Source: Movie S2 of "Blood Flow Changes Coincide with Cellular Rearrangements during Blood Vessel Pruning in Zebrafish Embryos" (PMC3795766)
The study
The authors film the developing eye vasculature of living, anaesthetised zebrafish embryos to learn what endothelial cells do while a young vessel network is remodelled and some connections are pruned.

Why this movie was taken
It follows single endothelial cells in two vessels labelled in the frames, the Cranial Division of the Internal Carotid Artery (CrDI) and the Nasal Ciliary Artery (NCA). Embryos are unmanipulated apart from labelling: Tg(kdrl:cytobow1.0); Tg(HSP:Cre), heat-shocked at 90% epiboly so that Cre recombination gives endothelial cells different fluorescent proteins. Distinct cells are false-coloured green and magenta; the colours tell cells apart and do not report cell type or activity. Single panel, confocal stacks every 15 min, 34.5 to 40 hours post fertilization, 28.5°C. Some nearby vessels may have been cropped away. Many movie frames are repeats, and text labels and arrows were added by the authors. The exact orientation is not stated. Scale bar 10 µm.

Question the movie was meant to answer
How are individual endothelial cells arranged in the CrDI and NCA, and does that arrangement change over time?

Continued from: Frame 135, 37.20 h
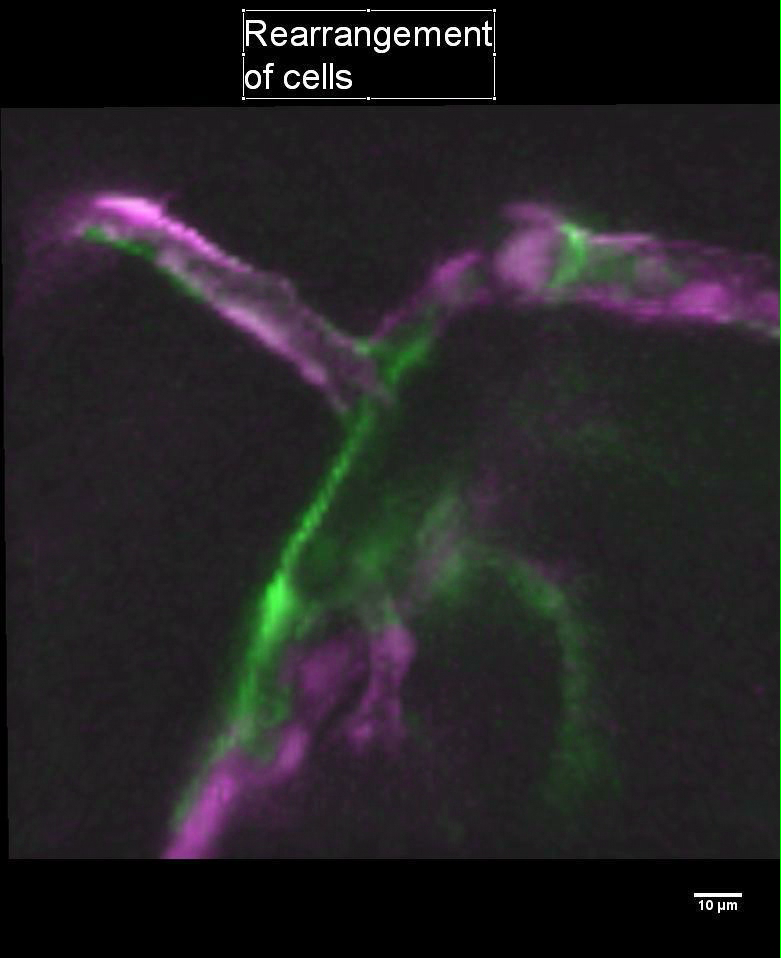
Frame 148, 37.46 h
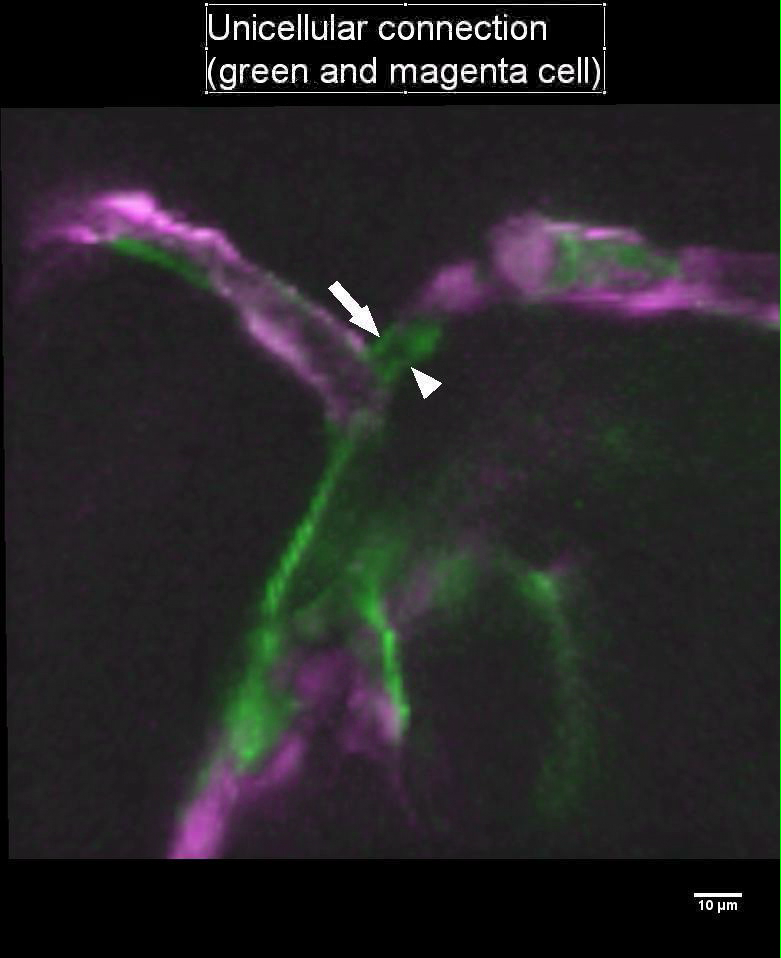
The short connection beyond the junction becomes unicellular: its two cells have slid apart until each probably spans its own stretch alone, as the authors' annotation now states. Over two new stacks, the second cell's label appears on the outer edge as well as the gap-facing side, around a small dim core that is probably residual lumen. The outer-edge cell withdraws from beside it into a compact body toward the outer vessel, leaving only a faint trace where they meet. Their long shared junction has probably shortened to an end-to-end contact, and the second cell must join to itself to seal the tube, as seen in zebrafish gut vessels (PMC4401649). A tube held by so little contact could separate next, but no break is proven. The rounded cell at the outer vessel has not divided.

The NCA keeps its even walls. The long CrDI cell's thick part fades while label strengthens about 30 µm farther from the junction, where a weaker patch already lay, so the cell may be shifting its bulk that way or two same-labelled cells may be changing separately. Near the lower CrDI, a differently labelled cell extends a thin, straight process beside the earlier branched one.

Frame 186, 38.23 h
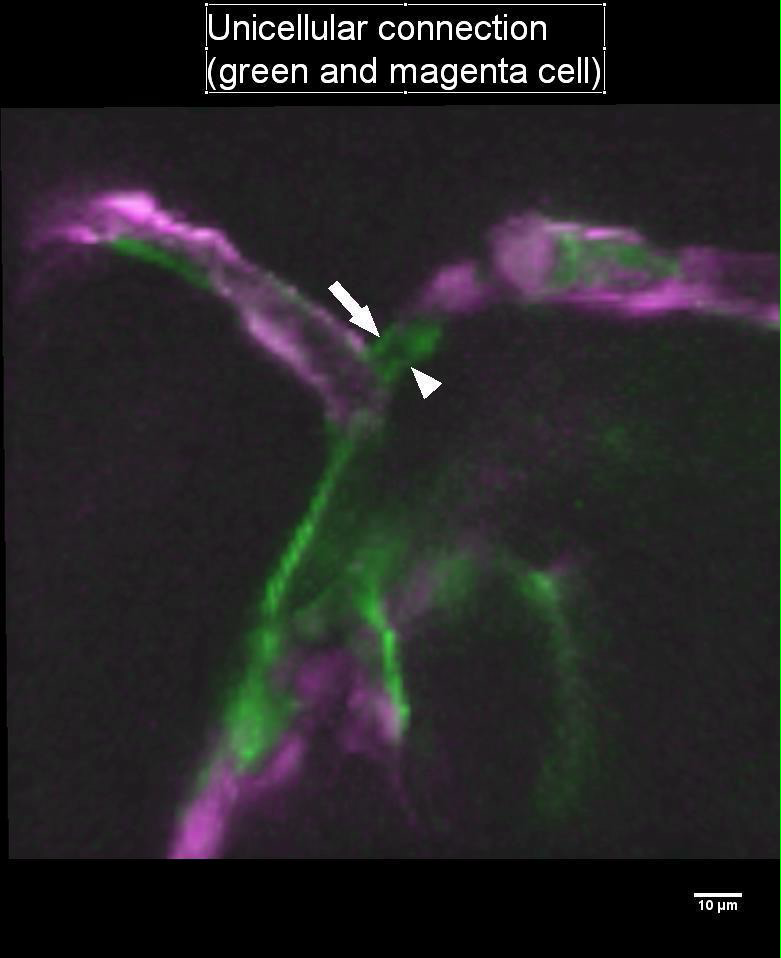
The cells show no further rearrangement here: a single stack is held under the authors' annotation, so the apparent three-quarters of an hour does not show that the unicellular connection is stable or that the rounded cell has delayed division.

The held view does support the serial reading. The authors' two pointers mark opposite walls of the short connection, and the second cell's label lies at both, whereas at the earlier annotated pause the two walls belonged to different cells. The outer-edge cell now sits beyond it as a compact body, with little overlap between them. Such a chain probably depends on two small contacts, one between these cells and one where the compact body narrows toward the rounded cell at the outer vessel. Either could be where the connection parts if it is being pruned, but a thin bridge may persist at both, and whether the residual lumen is continuous cannot be judged.

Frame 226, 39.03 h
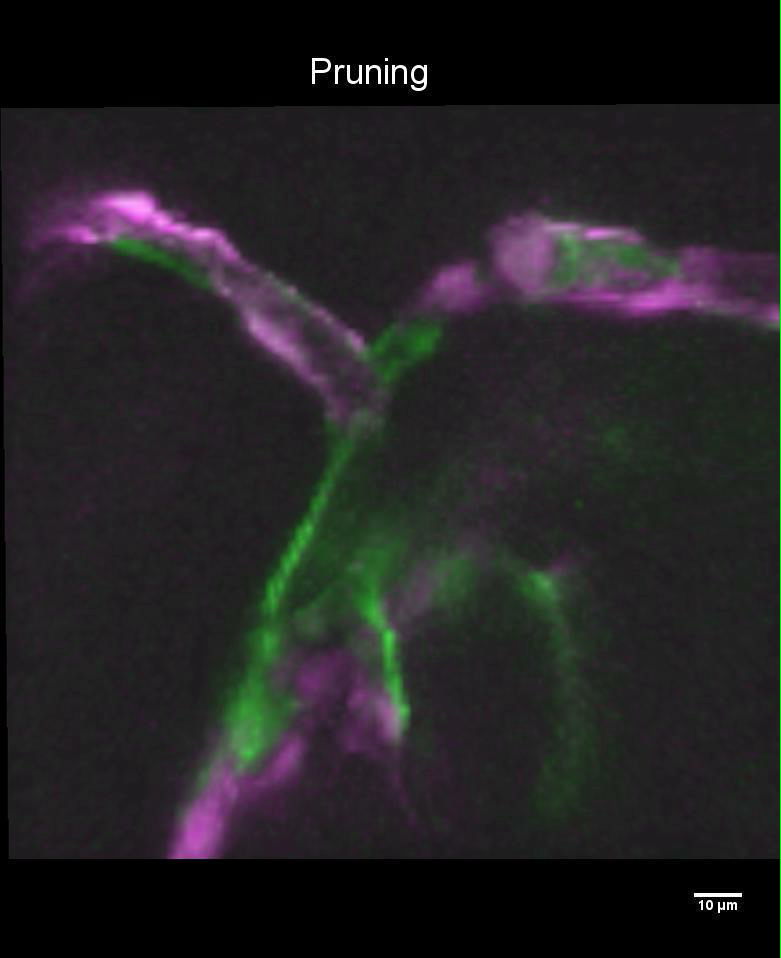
The cells do not move here: the same stack is held until the authors' caption announces pruning, so the caption describes what comes next and no connection has yet been lost.

Viewing the outer-edge cell's label alone strengthens the unicellular reading. That label is almost absent from both walls where the second cell lies, and the outer-edge cell's compact body only tapers faintly toward it. At the earlier single-label view, the outer-edge cell still formed a wall there, so it has withdrawn from the shared stretch and left the second cell to enclose any residual lumen alone. The outer-branch cell's label ends bluntly at the junction too, so it contributes no visible wall to this connection.

With the long shared junction gone, separation would probably require releasing only a small end-to-end contact, without opening a tube wall. Thin or unlabelled bridges could still be missed, and whether blood flow has already stopped cannot be judged.

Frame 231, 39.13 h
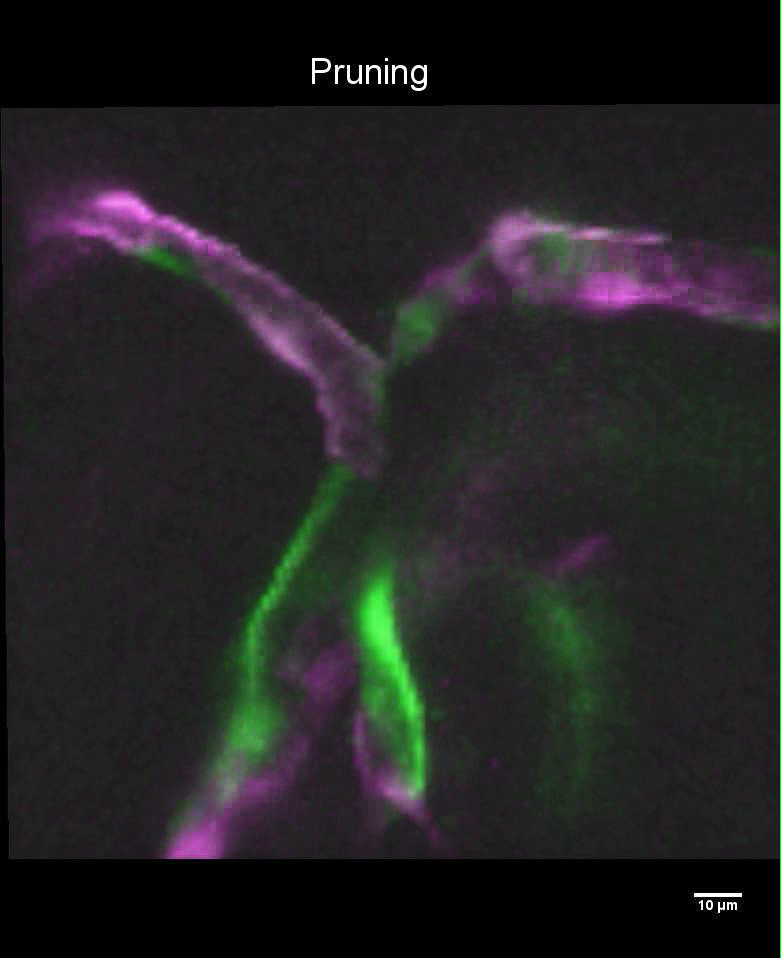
The short connection is coming away from the NCA-CrDI junction as its second cell retreats toward the outer vessel, so pruning is visibly under way. Over three new stacks (probably about 45 min), this cell's broad base tapers to a fine tip and its thick part shifts roughly 5 µm outward. The same label continues from the tip onto the NCA wall as a thin strip along the bend, so part of this cell, or a same-labelled neighbour, is still lodged in the main route. A faint contact may remain, so complete separation is unproven.

The retreat is not a simple continuation: the outer-edge cell first lies beside the second cell again, around a dim core, before the connection slims. The single-file arrangement I described was therefore not fixed, and residual lumen may have briefly reopened. The rounded cell flattens without visible division, making mitosis less likely.

Meanwhile, the NCA-derived wall extends about 10 µm into the CrDI, forming a smoother bend, probably as cells migrate and consolidate this route. Beside the lower CrDI, the two differently labelled processes thicken into a sprout whose tip advances about 14 µm, with a label on each side, suggesting a multicellular tube. The parallel vessel's long hooked protrusion fades and loses its visible link to its base, so it is withdrawing or leaving the imaged depth.

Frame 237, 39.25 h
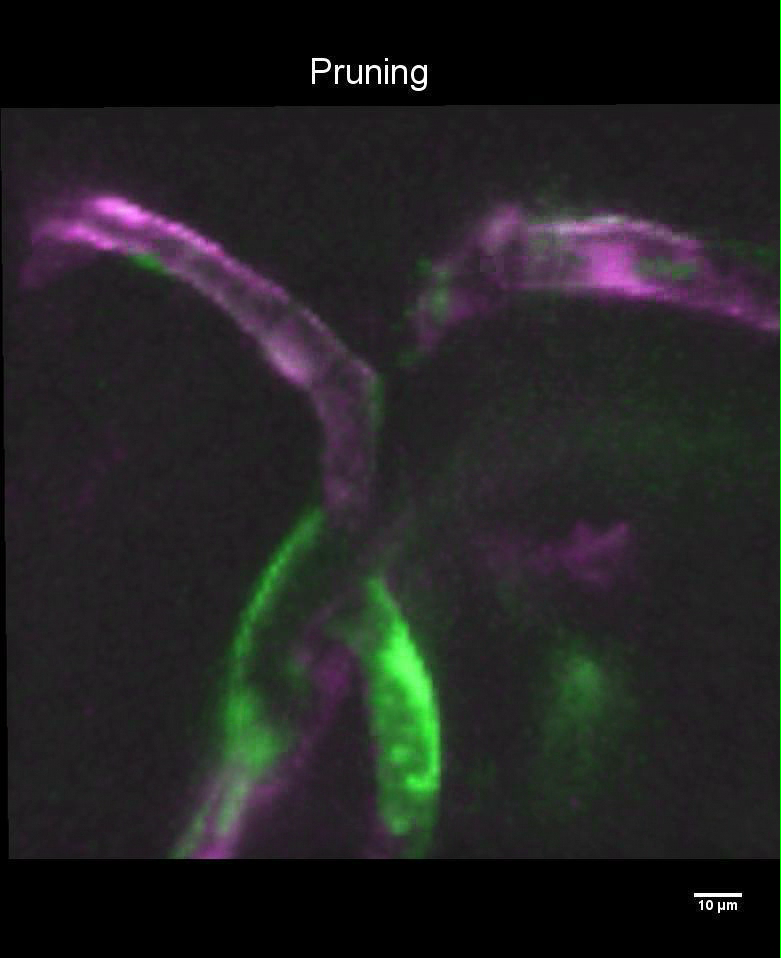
The short connection has now visibly parted from the NCA-CrDI junction, the clearest pruning step so far. Over three new stacks (probably about 45 min), its second cell's tip lets go in the first, ragged processes reach back to within about 5 µm of the junction in the second, and the stub then draws toward the outer vessel, leaving about 8 µm without visible label. A thin strip of the second cell's label stays on the NCA bend, so the break may have left part of that cell behind or released it from a same-labelled neighbour. No lumen wall is seen tearing open, which fits release of a small remaining contact. The stub again carries both labels, so the two cells probably crowd together while retracting; the speckling could be retracting processes rather than cell death. An unlabelled thread cannot be excluded; another embryo in this study keeps a fine thread at this site.

The NCA-CrDI route stays intact: its paired walls and dim core extend roughly 10 µm farther into the CrDI as the long CrDI cell's strip recedes and bows outward, consistent with inward migration and a widening lumen, though flow remains unseen.

In the new sprout, one cell spreads across the tube as its differently labelled neighbour recedes, so the multicellular arrangement I suggested there may be only transient.

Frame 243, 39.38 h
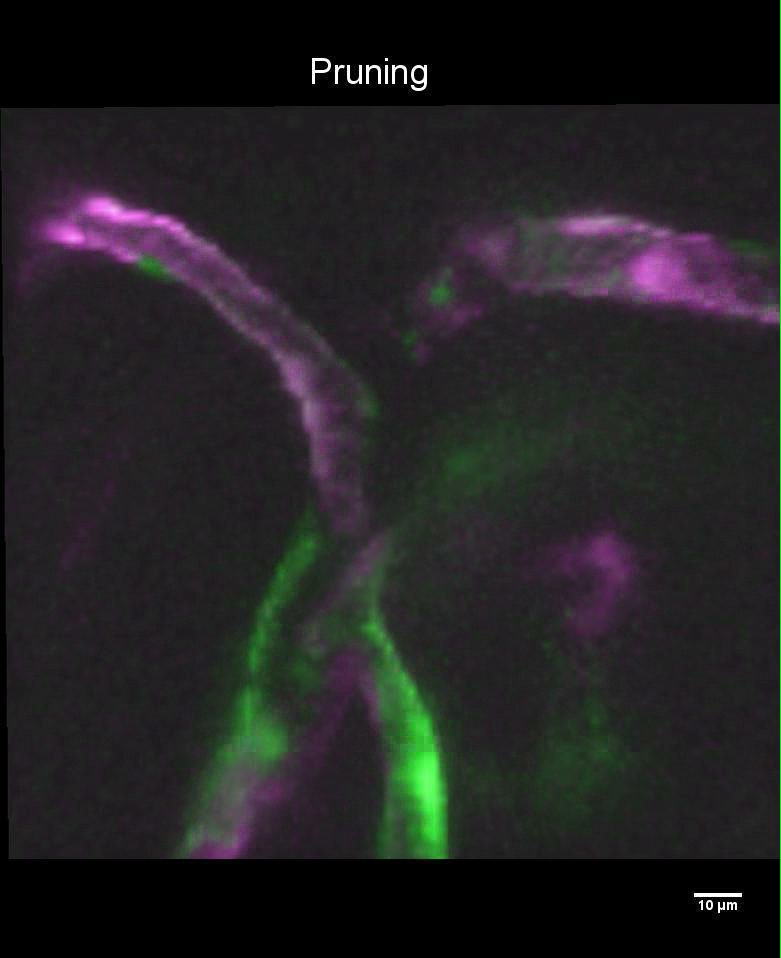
The pruned connection stays parted, and the vessels on either side are smoothing over the site. Over three new stacks (probably about 45 min), the unlabelled gap widens to roughly 14 µm, with no process seen growing back across it. The stub fades and slims but still carries both labels. Its cells are probably being drawn into the outer vessel, where a cell's thick part shifts about 7 µm away from the stub. One label in the stub has condensed into a spot, so local fragmentation cannot be excluded.

At the former junction, the NCA-CrDI wall rounds off its pointed corner into a smooth bend. The thick part on its inner side moves about 10 µm toward the CrDI and the wall advances slightly, so inward migration continues.

In the new sprout beside the lower CrDI, the strongly labelled cell tapers near its base as its thick part shifts about 25 µm toward the growing end. A differently labelled strip reappears along its inner edge, supporting a changing, multicellular wall. The lower end of the parallel vessel comes back into view and reaches the sprout's base, so the sprout probably continues that vessel.

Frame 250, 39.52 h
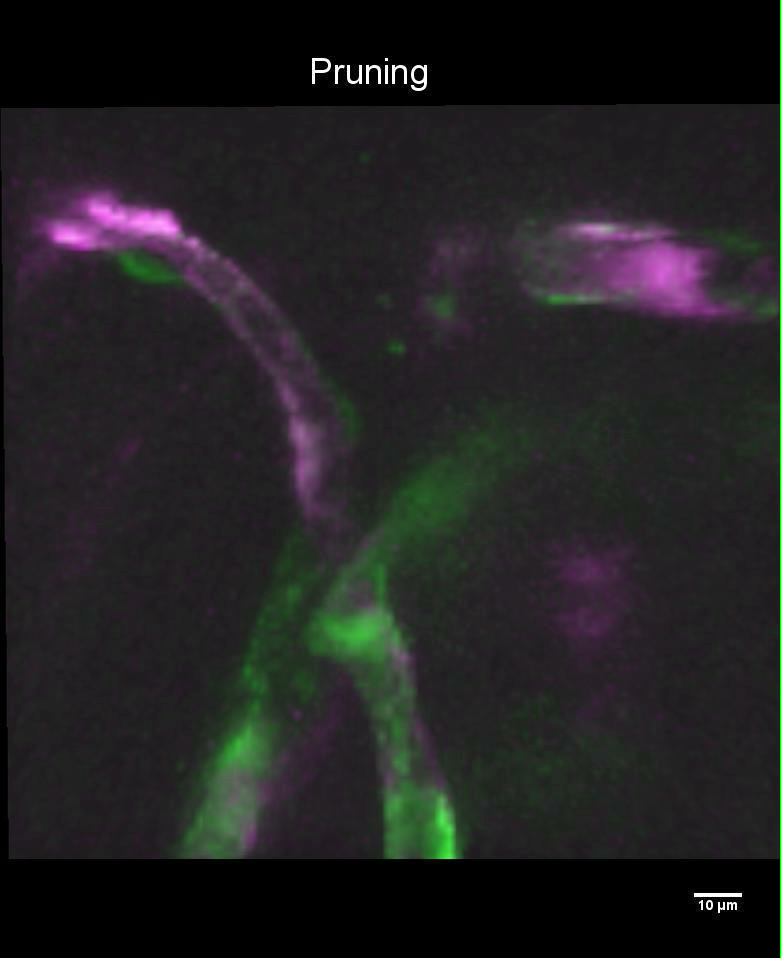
The pruned connection is being cleared, and the outer vessel seals its own wall where it attached. Over three new stacks (probably about 45 min), the stub fades and breaks into faint specks, now separated from the outer vessel by a few micrometres. That vessel ends bluntly around a dim core. Most cell material has probably been drawn in, but the isolated specks weaken my suggestion that the whole stub is absorbed; they could be shed membrane, or local cell death.

The NCA-CrDI route stays continuous but slims near the former junction, so its calibre still fluctuates. On the outer NCA's inner edge, a small spot of the other label spreads into a crescent about 12 µm long, probably a cell flattening along the wall.

In the sprout, the strongly labelled cell moves roughly 35 µm away from the CrDI and briefly shows a rounded rim. Behind it, both labels line a slimmer stretch. A same-labelled cell, or its remainder, gathers where the sprout, the parallel vessel and the lower CrDI meet, while the parallel vessel's arm leading to this point strengthens, perhaps as cells move in or the vessel rises into the imaged depth.

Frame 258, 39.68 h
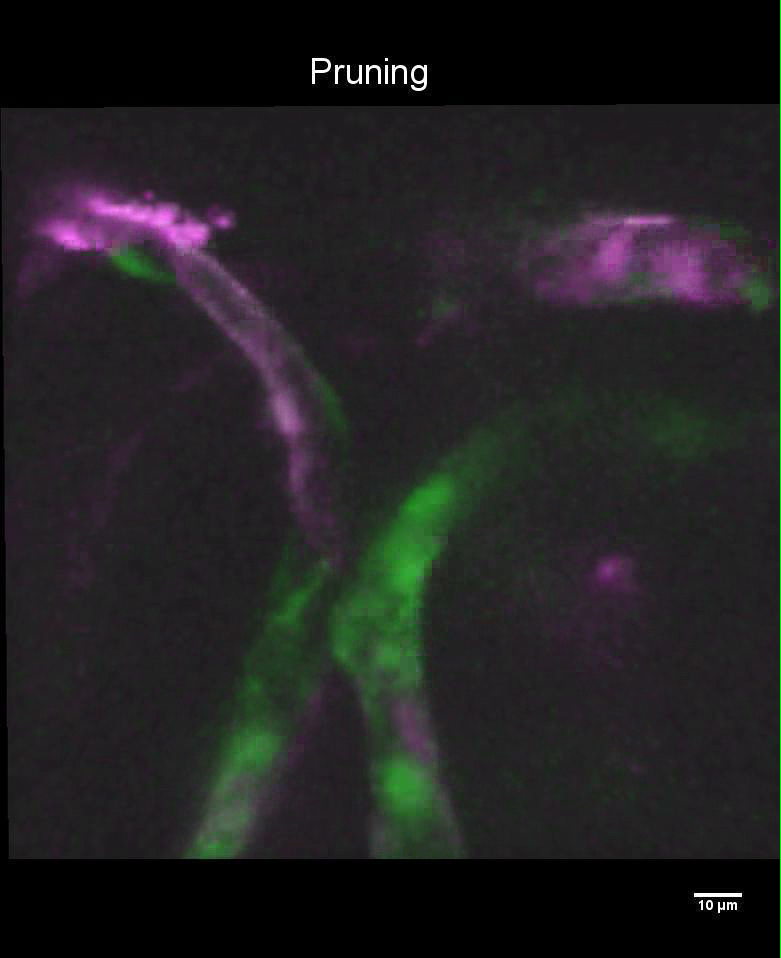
The pruned connection shows no sign of reforming, while the parallel vessel and its sprout now become the main site of rearrangement. Over four new stacks (probably about an hour), the cell gathered at their contact with the lower CrDI first borders a widening, triangular dim space, probably lumen. Its thick part, or that of a same-labelled neighbour, then moves roughly 30 µm down the sprout, slowly at first and fastest at the end. A small, differently labelled cell part travels beside it, consistent with migration within a shared wall.

Label then spreads across the triangular space and the parallel vessel's upper arm thickens, so arm and sprout form one broad, continuous tube. A dark seam now separates this tube from the CrDI, so that contact may be weakening, although overlap in depth could mislead.

At the outer vessel, a cell spreads toward the blunt end, probably covering the closed wall, as the stub specks fade. The NCA stays evenly walled, but its inner thick part drifts back about 5 µm, so inward migration is not steady.

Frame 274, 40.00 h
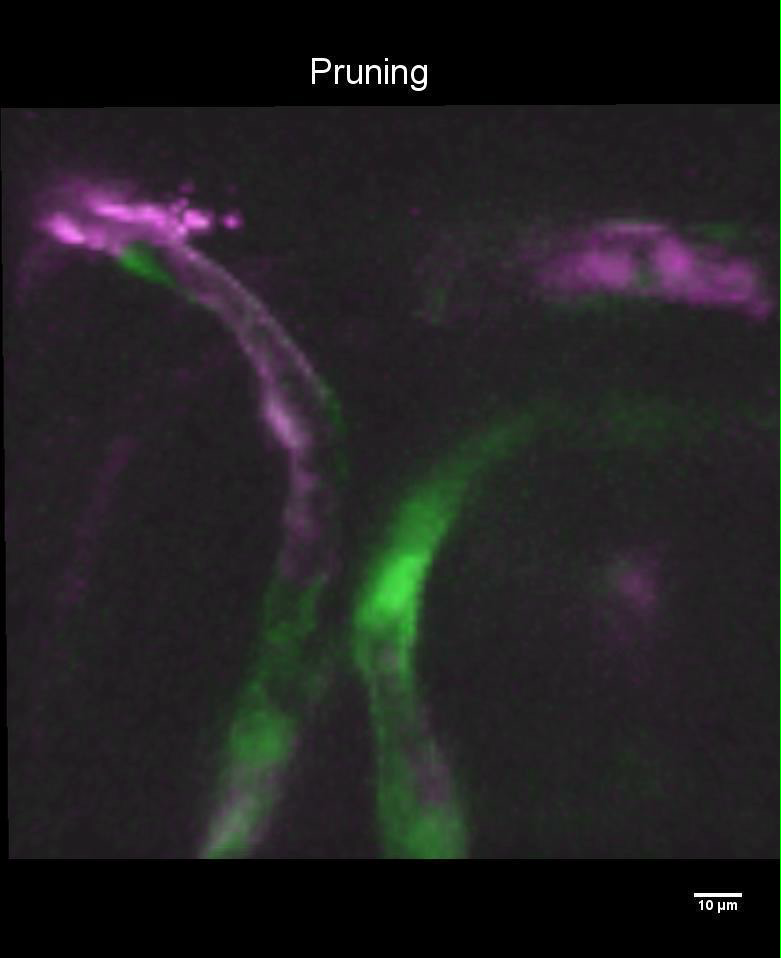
The network ends with the pruned connection still absent, and the parallel vessel, now continuous with its sprout, is drawing apart from the lower CrDI. Over two new stacks (probably about 30 min, the second held to the end), its pointed contact pulls back about 5 µm, its broad triangular region slims by roughly a third, and the seam becomes a narrow dark gap. This favours real weakening over depth overlap, although faint label lingers there and separation is unproven. Within this tube, strong label gathers beside the former contact, probably a cell body arriving, while both labelled cell parts farther down the sprout advance about another 10 µm, so its cells remain mobile.

The NCA-CrDI route widens at its narrow bend and keeps paired walls of both labels. Fine specks beside the outer branch could be processes or fragments.

Overall, cell arrangement is dynamic: the NCA went from serial to multicellular as it opened, whereas the short connection went from multicellular to unicellular, wavered, then parted. Blood flow could guide this, but is not shown.

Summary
Endothelial cells remodel this eye network by sliding past one another, changing shape and migrating, so some routes open while others are lost. At 34.50 h the NCA was a thin chain of cells meeting end to end, whereas the CrDI had differently labelled cells side by side. By 34.84-34.94 h NCA cells overlapped around a dim core, probably lumen, which appeared to join that of the CrDI. The junction narrowed at 35.04 h, then consolidated by 35.25 h. The short CrDI stretch between this junction and the outer vessel, marked by the first CrDI arrow, slimmed at 37.20 h and became largely single-file by 37.46 h. It briefly regained overlap, retracted at 39.13 h and parted at 39.25 h. The NCA and lower CrDI remained as one route. Flow probably guided this, since the CrDI stays in the study's NCA-ablation movie, but it is not visible here. Times are approximate: held views distort the labels, and 40 distinct stacks would take nearly 10 h at 15 min each, or about 8.5 min each if spread over 5.5 h, so my elapsed-time estimates may be too long.

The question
The movie answers partly on cell arrangement and clearly on whether it changes. The NCA went from serial (34.50 h) to multicellular (34.78-34.94 h), as the two end cells met above the one between them, and kept both labels to 40.00 h. The short CrDI stretch went the other way: two cells shared it at 35.95 h, slid apart at 37.20 h, and left a largely unicellular connection at 37.46 h, best supported by the single-label views (36.78 and 39.03 h). It then separated (39.13-39.25 h). A similar order, with a unicellular stage before the last contact is released, is known from zebrafish gut vessels (PMC4401649). The remaining CrDI is less certain, because NCA-derived cells entered it. Without junction labelling, same-labelled neighbours, unlabelled cells and thin bridges stay hidden, and one example cannot show that unicellularity causes pruning.

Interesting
1. The NCA's dim core appeared from both ends before the cells clearly overlapped (34.68-34.84 h). Lumen in the incoming sprout before it connects has been reported (PMC4406013), so lumens may meet while the cells slide together. Moderately sure of the order; lumen identity is inferred. Test: image a junction reporter such as labelled ZO-1 or VE-cadherin with injected fluorescent dextran, and repeat in embryos without heartbeat.

2. The short CrDI connection regained side-by-side overlap before it parted (39.13 h), and a strip of its second cell's label stayed on the NCA bend afterwards. The unicellular state may be reversible, and the last cell may not leave whole. Moderately sure of the overlap, because the cells could overlap only in projection; less sure of the strip, which could be a same-labelled neighbour. Test: faster three-dimensional imaging with junction, nuclear and flow markers, then altering flow at the single-file stage.

3. A sprout grew beside the lower CrDI from two processes (37.20-39.25 h), became continuous with the parallel vessel (39.68 h), and both then drew away from the CrDI (39.68-40.00 h). This could be a second pruning event; a temporary branch between the CrDI and the caudal division has been described (PMC5405983), but whether this is that link is a guess. Low to moderate confidence, since separation is unproven. Test: image longer with all endothelial cells labelled, tracking nuclei and blood cells; a cell-death reporter would also explain the stub's specks.

